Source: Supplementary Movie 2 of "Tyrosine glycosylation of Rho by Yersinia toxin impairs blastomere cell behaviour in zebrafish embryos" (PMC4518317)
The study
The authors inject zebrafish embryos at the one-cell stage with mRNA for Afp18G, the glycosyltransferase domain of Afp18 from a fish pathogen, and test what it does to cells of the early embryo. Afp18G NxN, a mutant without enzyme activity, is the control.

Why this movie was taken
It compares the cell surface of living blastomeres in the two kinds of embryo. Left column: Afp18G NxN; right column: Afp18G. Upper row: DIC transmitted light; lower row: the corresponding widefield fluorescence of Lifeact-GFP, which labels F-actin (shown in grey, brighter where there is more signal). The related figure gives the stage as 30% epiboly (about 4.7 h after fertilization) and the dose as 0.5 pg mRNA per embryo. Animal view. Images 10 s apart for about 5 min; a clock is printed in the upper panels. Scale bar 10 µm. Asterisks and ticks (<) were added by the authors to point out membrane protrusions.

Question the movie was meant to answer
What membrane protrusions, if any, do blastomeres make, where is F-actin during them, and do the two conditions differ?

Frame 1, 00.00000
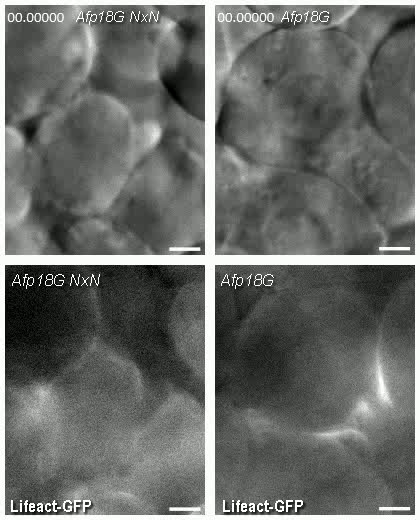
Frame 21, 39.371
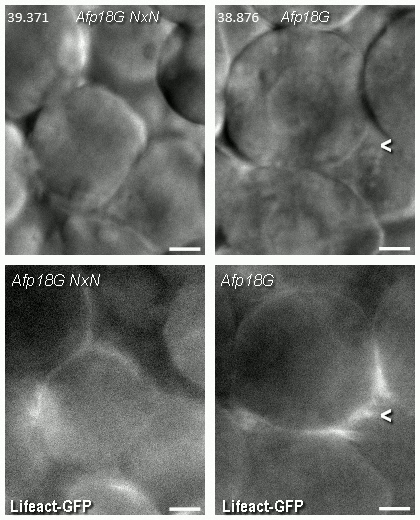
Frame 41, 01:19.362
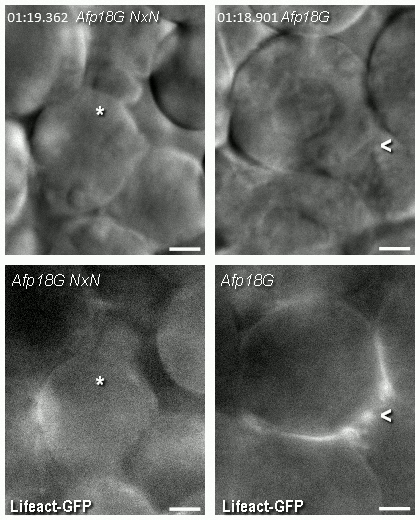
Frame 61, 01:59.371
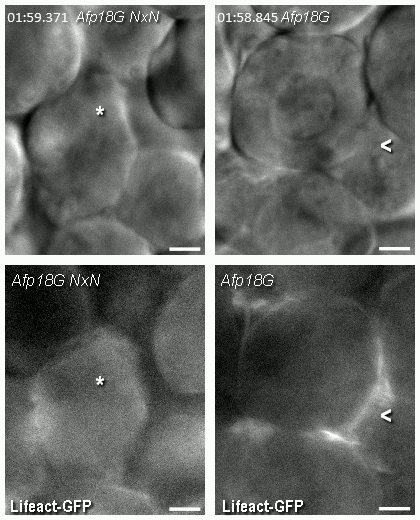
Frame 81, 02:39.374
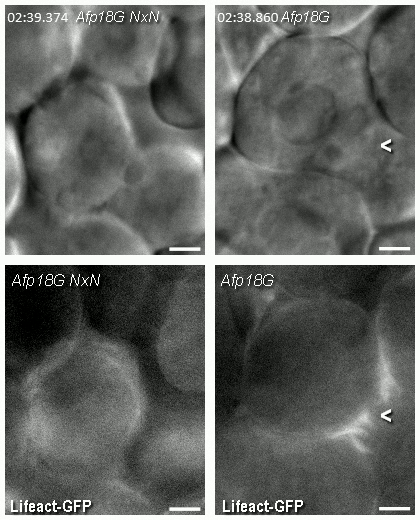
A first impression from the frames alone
The margin that blebs twice later becomes the actin-rich front. Seen: the first knob sits on this side (frames 1-21). The second lobe forms at its upper end (frames 38-59). The Lifeact-GFP crescent then builds over much of the same stretch from about frame 88, advances and sends out strands (frames 113-147). The notes describe a switch in mode, but not that it happens on nearly the same piece of surface. Inference: bleb expansion and healing may leave a primed patch, with new cortex, recruited nucleators or lost adhesion, where actin-driven protrusion starts. Alternatively, this may simply be the only free surface next to a gap, so both modes have to use it.

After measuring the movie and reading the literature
Blebs and actin front share one free edge
In one control fish-embryo cell, two balloon-like bulges and a later actin-filled protrusion appear on the same side, but actin brightens along the whole free edge, including a stretch that did not bulge, so one cell cannot show that the bulges caused it.

The test this idea needs, comparing free margins with and without recent blebs in many cells in 3D, cannot be run: the movie offers one control cell, two knobs and one front, in single-plane widefield with changing focus.

The same-side coincidence is real in that cell. A knob near 0-20 degrees is out in the first image and absorbed by 40 s; its growth is not filmed. The second, marked by the authors, pushes the Lifeact outline at 60-80 degrees from 51-55 to 77 px, is actin-poor, and recedes by 180 s. A Lifeact crescent then builds over the gap-facing arc and sends out strands from about 240 s. Centre signal falls meanwhile, so display scaling is not the cause. A faint rim was already there before the second bleb.

Is the front tied to the blebbed patches? Evidence is mixed. The stretch between them, which did not bulge, lights strongly too and has the highest maximum in 8 of 10 analysis variants, while contact sides at -150 to -60 degrees stay low. Against my reading, the second bleb's arc reaches half-maximum first in 10 of 10 variants, by 20-40 s over that stretch, and the first bleb's arc is slightly the brightest at 110-160 s, though without a lead at half-maximum. Actin in the second arc rises while its edge recedes, as expected if cortex returning during retraction, which the paper describes, merges into the front.

The other condition shows that a bleb is not required, at least with RhoA inhibited. The single Afp18G cell has an actin-rich edge from the start and no clear round knob by eye, and the paper counts almost no blebs but a number of cells with actin protrusions that does not differ significantly. A bias in normal cells remains possible.

I favour one free surface used by both modes, perhaps on a side already polarised (65%, inferred). Returning bleb cortex (15%), priming by healed blebs (13%) and overlap in projection (7%) remain. Cause is untested.

The source prints the bleb and the front of this cell in Fig. 5a and 5b without connecting them; Figs 3 and 4 do not show the sequence. The nearest paper opened, PMC5010735, already reports alternating blebs and actin-rich protrusions in zebrafish cells. What is left is a single example of same-side succession, with no repeat testable in Movie 1.

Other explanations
1. A healed bleb primes the patch, about 13%. For: bleb 2 arc reaches half-maximum first in 10 of 10 variants; bleb 1 arc weakly brightest at 110-160 s; inner arc at frames 81-86 could be old cortex. Against: bleb 1's arc has no lead at half-maximum; the unbulged stretch lights strongly too; Afp18G cells form actin protrusions almost without blebs.
2. Actin returning as bleb 2 retracts merges into an independent front, about 15%. For: the rim in that arc rises from 15 to 86 grey (150-190 s) while its edge recedes from 61 to 52 px (150-190 s); the paper reports slightly enhanced Lifeact on retraction. Against: does not explain the rest of the crescent by itself.
3. Another height, or another cell's sheet, under the same margin, about 7%. For: single-plane widefield, DIC contrast reversal, sheet edge at frames 111-121. Against: Lifeact outline looks continuous from 120 to 240 s.
4. Display scaling or bleaching: rejected.

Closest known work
Nearest, opened by passages: PMC5010735. Zebrafish mesendoderm cells with Lifeact alternate blebs and actin-rich protrusions; in runs, actin protrusions are focused at the front and blebs poorly oriented. Same: both modes alternating in single zebrafish cells. Differs: gastrula, transplanted cells, no site-by-site succession in the passages read. Left as new: only one blastula-stage example in which the bleb side later becomes the front.
PMC2994655 (opened): blebs, lamellipodia and filopodia in prechordal plate cells, proportions set by membrane-cortex attachment.
PMC3989058 (opened): review; embryonic cells often form both and can switch rapidly.
PMC7465517 (opened): Dictyostelium pseudopods start near previous pseudopods; not blebs.
PMC5532237, PMC7588466 (abstracts only): bleb site from geometry; E-cadherin confines blebs to the front.
Trinkaus 1973, Bergert 2012 and Tyson 2014 were seen only as references and not read, so prior reports of the succession may exist.

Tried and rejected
A rim ratio failed after 250 s because strands entered the gap window; replaced by grey differences and rechecked with 10 variants. The recheck removed my earlier statement that bleb 1's site stayed dim after absorption: it was the brightest arc at 110-160 s. Automatic edges at 0-20 degrees before 60 s and above 90 degrees are unreliable. DIC-fluorescence matching failed in the right column and at some times. A dark knob at the lower-right contact at frame 81 has unclear ownership and was not used as a control. Movie 1 is too slow.

